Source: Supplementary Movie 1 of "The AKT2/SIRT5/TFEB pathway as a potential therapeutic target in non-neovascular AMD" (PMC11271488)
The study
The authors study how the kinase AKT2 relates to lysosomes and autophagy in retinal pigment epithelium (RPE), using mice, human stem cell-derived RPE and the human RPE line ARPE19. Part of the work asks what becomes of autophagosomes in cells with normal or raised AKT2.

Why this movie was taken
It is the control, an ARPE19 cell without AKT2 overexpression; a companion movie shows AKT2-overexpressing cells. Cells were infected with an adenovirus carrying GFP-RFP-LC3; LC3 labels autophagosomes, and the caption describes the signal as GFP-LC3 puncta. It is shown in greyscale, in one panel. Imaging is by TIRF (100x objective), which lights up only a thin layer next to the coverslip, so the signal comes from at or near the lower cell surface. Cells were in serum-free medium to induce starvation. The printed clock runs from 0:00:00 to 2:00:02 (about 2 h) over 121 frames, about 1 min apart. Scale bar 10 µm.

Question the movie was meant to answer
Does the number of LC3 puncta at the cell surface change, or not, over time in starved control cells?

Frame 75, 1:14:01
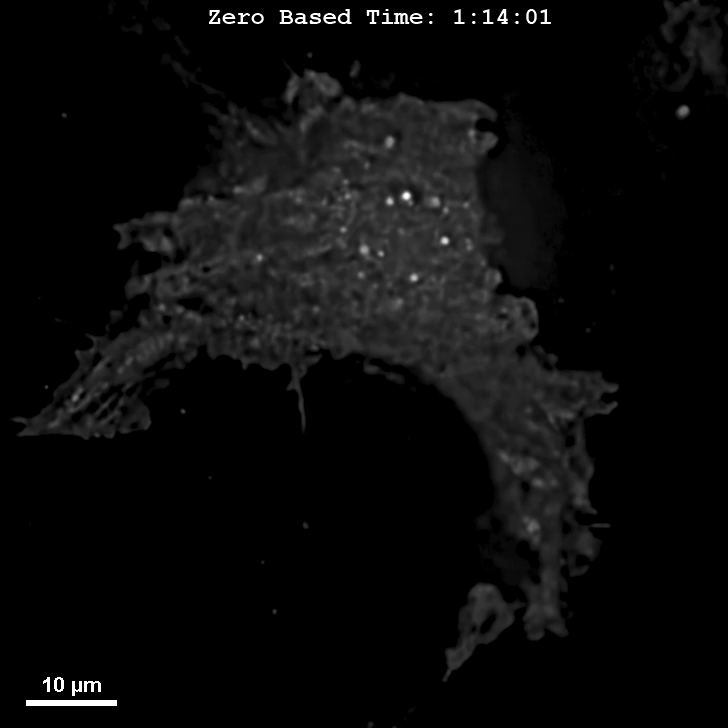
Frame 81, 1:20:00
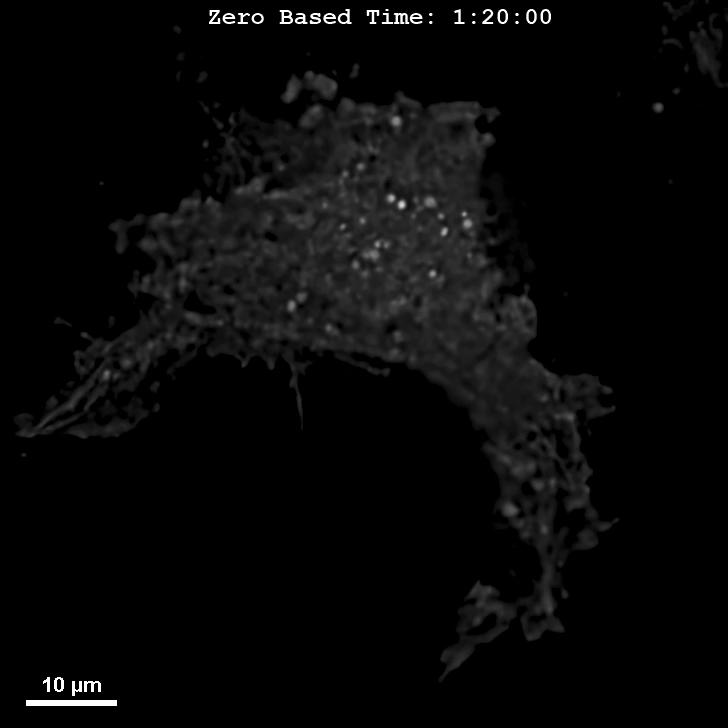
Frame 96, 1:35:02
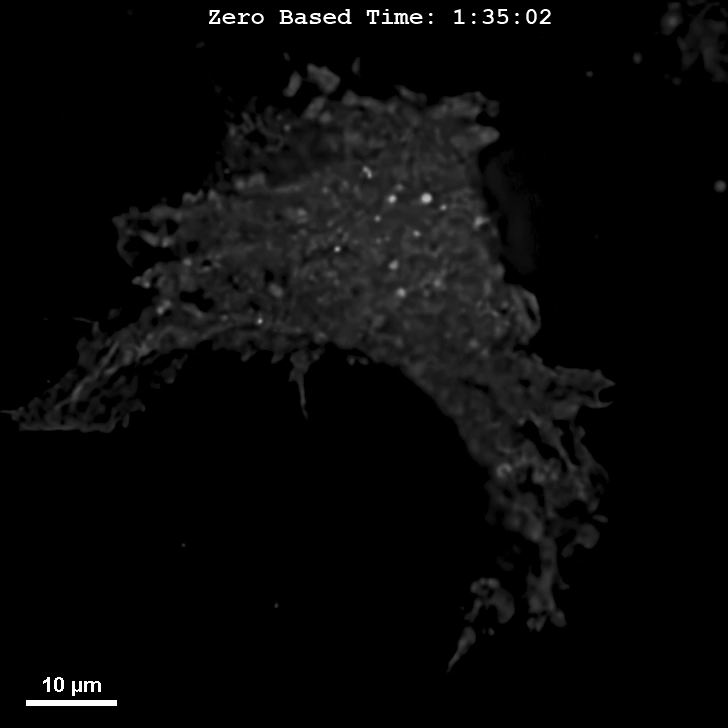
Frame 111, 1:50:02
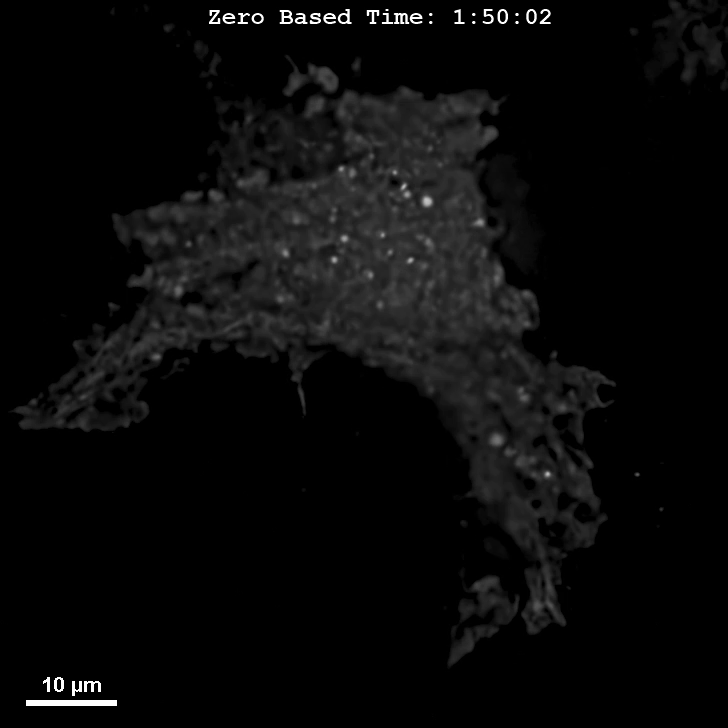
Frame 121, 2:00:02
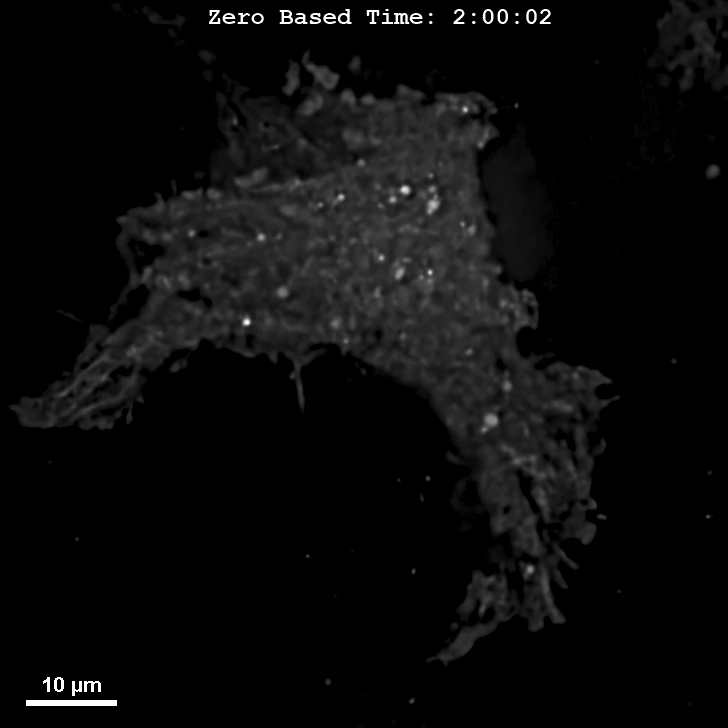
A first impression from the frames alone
A fixed LC3 site fills gradually and then persists for nearly 50 minutes. Seen: the site begins as a dim patch at about 1:11, brightens over roughly 10 to 15 minutes, and stays within about 1 µm while most neighbours turn over. After 1:53 it alternates between one large spot and a small group. Known: an autophagosome in mammalian cells usually forms and fuses within minutes to a few tens of minutes. Inference: a stationary assembly or docking hub, for example an ER-anchored site, explains fixed position, slow filling and changing composition better than one travelling autophagosome. A stalled, non-acidified organelle or an LC3 aggregate is possible.

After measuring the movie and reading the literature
A long-lived LC3 body near the coverslip
One roughly 1 µm autophagy-marker body in one starved cell stays in nearly the same place for about 49 minutes and slowly brightens; it is one of 3 such long-lived bodies among 262 bright tracks in that cell, and the movie cannot tell a slow vesicle or clump from a special assembly site.

What the site is cannot be settled from this movie: the deciding tests need bleaching, the red channel, p62, LAMP1 and ER markers, or a second imaging depth.

What is seen is one site in one starved control cell. Most bright LC3 puncta near the coverslip vanish within minutes (median track 2 frames), and 3 of 262 bright tracks reach 40 min. This one is tracked over frames 72-121, with 98% of positions within 1 µm of its median place. Shuffled frames gave no body track that long, and the place is occupied in 84-92% of late frames against 2% for a typical place. Of 194 random-start followers, only those that had converged on the site matched it.

It also brightens, about 1.9-fold between frames 73-83 and 91-98, unrelated overall to the cell's brightness or sharpness. But the rise takes 20-25 min rather than 10-15, is not sustained (it dips in frames 99-109), and may begin earlier, from a dimmer patch 1-2 µm away. Width stays near 1.0 µm. The late 'small group' is a body with puncta alongside, except at frame 116, where identity is lost.

A fall to 0.54 of its neighbours at frame 108, recovered a minute later and not shared by the rest of the cell, suggests that position rather than content can set brightness. Two other falls, at 101 and 104, were partly frame-wide, so this argument rests on one frame.

Place-keeping and strong brightening rarely go together. Of six tracks of 40 min or more in the two movies, only this one shows both. Another control punctum brightens 2.6-fold while travelling about 3.5 µm. In the AKT2 cell 3 of 563 bright tracks last as long and keep their place more tightly, but their brightening is weak (1.15-1.37-fold, rho at most 0.32).

I favour a long-lived, slow LC3 vesicle lingering near the coverslip (about 55%); an aggregate, slow LC3 loading and a hub remain. The nearest work opened already scores many LC3 vesicles immobile over 2.5 min and finds still-neutral LC3/LAMP1 vesicles. Assembly at ER-plasma membrane contacts is known from fixed cells.

The paper counts spots per frame and plots the sum in Supplementary Fig. 9c, without dwell times. What is left as new is small: a few bodies of 40 min or more, in one cell per condition, that such counts cannot separate from new arrivals.

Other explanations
1. Assembly or docking hub with exchanging content (first reader): about 12%. For: one place for 49 min, small puncta alongside in frames 112-121. Against: one round body in most frames, no resolved arrivals account for the rise, and place-keeping with strong brightening occurs in 1 of 6 tracks of 40 min or more. Needs ER, WIPI2 and bleaching; not testable here. 2. LC3/p62 aggregate: about 15%. For: long life, round, adenoviral LC3. Against: constant fitted width. Needs p62 and bleaching. 3. LC3 loading onto, or small fusions with, one vesicle: about 13%. For: sustained rise, line better than one step. Against: fall and recovery at frame 108; no clear mergers. 4. Unrelated puncta passing one place: about 3%. Against: occupancy and shuffled tracks. May hold around frame 116. 5. Focus, bleaching, display scaling or duplicate frames as cause of the whole event: about 2%. Against: no near-duplicate frames, no overall correlation. For: falls at 101 and 104 partly frame-wide; images look deconvolved, so intensity is not absolute.

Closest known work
Nearest: PMC8732932 (opened, passages): tandem-LC3 vesicles tracked in HEK293T for 2.5 min; those with net movement under 0.5 µm toward or away from the nucleus are scored immobile, and neutral LC3/LAMP1 vesicles are described. Same: slow green LC3 vesicles are ordinary. Left as new: only a dwell of 40 min or more near the basal surface, in 3 of 262 and 3 of 563 bright tracks, one cell each. PMC6625982 (opened, passages): LC3 with p62 aggregates when autophagy is impaired; knockout cells, no 2 h tracking. PMC4207750 (opened, passages): EGFP-LC3 puncta may be autolysosomes. PMC5731517 (opened, passages): autophagosome assembly at ER-plasma membrane contacts, fixed ATG16L1 images. PMC8143212 (opened, passages): ATG13 in live starvation and mitophagy; no LC3 dwell time seen. PMC9794774 (opened, passages): bleaching test for closed compartments. Nine searches showed no TIRF study of LC3 dwell time in RPE.

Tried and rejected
Global focus or brightness as cause of the whole rise (no correlation), though two short falls are partly frame-wide. Passing puncta. One-step fusion. Near-duplicate frames (none). Size growth (width constant). First tracking run counted scale-bar text; redone without it. Wide or dim cell-edge features in a check were excluded by a brightness cut in a check. Random followers that matched the site proved to be on it (3 of 3). My earlier claim that three falls show depth movement is narrowed to one frame.

